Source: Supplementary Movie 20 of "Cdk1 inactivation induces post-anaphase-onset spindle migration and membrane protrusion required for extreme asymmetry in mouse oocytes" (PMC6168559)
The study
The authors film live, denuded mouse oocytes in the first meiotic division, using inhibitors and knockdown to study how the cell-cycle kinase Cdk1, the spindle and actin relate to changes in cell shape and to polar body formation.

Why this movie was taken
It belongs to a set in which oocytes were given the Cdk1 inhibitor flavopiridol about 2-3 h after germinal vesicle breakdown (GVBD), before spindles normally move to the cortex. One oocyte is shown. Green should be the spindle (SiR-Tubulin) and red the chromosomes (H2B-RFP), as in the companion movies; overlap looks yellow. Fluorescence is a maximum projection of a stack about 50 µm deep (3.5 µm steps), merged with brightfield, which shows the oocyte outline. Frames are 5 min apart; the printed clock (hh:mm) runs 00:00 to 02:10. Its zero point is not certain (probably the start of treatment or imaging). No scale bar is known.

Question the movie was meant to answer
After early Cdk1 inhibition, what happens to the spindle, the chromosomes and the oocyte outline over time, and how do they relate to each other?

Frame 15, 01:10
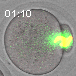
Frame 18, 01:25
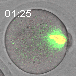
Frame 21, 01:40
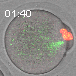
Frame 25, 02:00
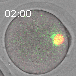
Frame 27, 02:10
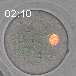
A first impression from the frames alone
Microtubules return briefly as chromatin re-enters the oocyte, then vanish although it stays inside. Seen: SiR-Tubulin is almost absent around chromatin at 01:45-01:50, overlaps it at 01:55, caps it at 02:00, shrinks to a fan at 02:05 and is nearly gone by 02:10. Chromatin remains visible throughout, so it has not simply left the stack. Shortage of tubulin in the lobe could explain the return but not the second loss, which happens with the chromatin in open cytoplasm. Inference: the burst may be a short nucleation pulse while chromatin meets fresh cytoplasm, before low Cdk1 or consumption of a local factor ends it. It may also be a capture of existing cytoplasmic microtubules.

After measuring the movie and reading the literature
Brief microtubule return around chromatin re-entering a mouse egg
In one filmed mouse egg cell whose division enzyme was blocked, microtubule dye signal lost from around the chromosomes came back for about 10-15 minutes as the chromosomes slid back into the cell, then mostly faded; why is untested.

First, what could not be tested: z-position, Cdk1 or Ran activity, and a control without re-entry. The event is one of one; none of five other movies contains the same sequence.

After early Cdk1 inhibition this oocyte's spindle pushes out a lobe and collapses, and the chromatin enters a lobe without it. Does microtubule signal return briefly as chromatin comes back? It does. In the first two pixels outside the chromatin, green is 0.8-1.0 at 01:40-01:50, then 33 at 01:55, 42 at 02:00, 24 at 02:05 and 7.5 at 02:10. Whole-oocyte haze shows no rescaling, no frames repeat, and random masks in the cytoplasm stay far below the on-chromatin values. The published green channel of the same oocyte shows the same order. Signal lying over chromatin is less secure: in a spindle-free nocodazole oocyte it also rose from 34 to 55 as chromatin compacted. The spot at 02:10 may be bleed-through, or dye in a forming nucleus. The halo is the reliable measure, and it ends low rather than at zero.

Cause is untested. The cap lies on the cytoplasm-facing side, in a region with little green beforehand. That favours new or newly stabilised microtubules. Several measurements go the other way. At 01:40 a bundle had stayed behind and then vanished within one frame. A speck and a small rise near the lobe base already appear at 01:50. The cap shifts about 14 pixels while the chromatin shifts three. Distant haze falls by about a quarter of the near-chromatin gain between 01:45 and 01:55. The stack covers 50 um around the starting spindle plane, so a remnant drifting out and back, or recruitment of dispersed microtubules, remains possible.

The second loss is unsurprising. Under flavopiridol, chromatin in cytoplasm loses most microtubules in Movies 18 and 19, and the authors attribute collapse to an interphase-like state. Tubulin shortage in lobes is not a general rule, since lobes in Movies 10 and 19 keep microtubules.

The paper plots the event in Supplementary Fig. 8c, but its legend and the passages read discuss only the receding protrusion. Chromatin-induced spindle assembly in mouse eggs is known. What is left as new is the loss-return-loss sequence in one oocyte. The next step is the raw z-stacks of this oocyte and the other three with receding protrusions.

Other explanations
1. A remnant of the collapsed spindle passes beside or over the chromatin, or returns from outside the stack. For: at 01:35-01:40 a separate bundle stays in the oocyte as chromatin leaves (brightest spot 120 then 72) and is lost in one step; the later cap shifts about 14 px while chromatin shifts about 3; the stack is +/-25 um around the initial spindle plane. Against: only a 17.2 speck is visible at 01:45-01:50. About 30%. 2. Chromatin gathers existing dispersed cytoplasmic microtubules. For: inner-side cap; distant haze falls by about a quarter of the gain between frames 22 and 24. Against: haze rises again at frame 25 while the cap still grows, and near-lobe cytoplasm is almost free of green at frame 22. About 17%. 3. Bleed-through, nuclear partition of free dye or tubulin, or a display effect. For: explains some on-chromatin green and the final nucleus-shaped spot. Against: signal extends outside the chromatin and moves. About 8% as the whole cause. 4. Lobe lacks tubulin and fresh cytoplasm restores it: not a general rule, as lobes in Movies 10 and 19 keep microtubules; not excluded for this lobe.

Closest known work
PMC6168559 (opened): same oocyte; the signal is plotted but not described in the parts read. Nearest mechanism, PMC3179692 (opened, passages): chromosomes and DNA beads induce spindle formation in mouse eggs; same principle of chromatin-driven assembly, but not after Cdk1 inhibition and not a transient on re-entry. PMC2556383 (opened, passages): TPX2, a Ran target, in meiotic spindle assembly; no loss-return-loss in the passages read. PMC11222656 (not opened, abstract opening only): soluble tubulin concentrates in the nuclear volume in C. elegans oocytes; relevant to the partition rival. Left as new: only the loss-return-loss sequence, in one oocyte.

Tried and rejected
Display rescaling, duplicate frames, loss of brightfield focus, chance noise (random masks) and pure bleed-through (off-chromatin ring) were tested and rejected as the whole cause. A possible weaker repeat in Movie 19 was rejected after splitting its chromatin into near and far halves. An earlier statement that the haze shows no depletion was withdrawn: it falls by about a quarter between frames 22 and 24. Searches gave no title or abstract opening describing such a transient.

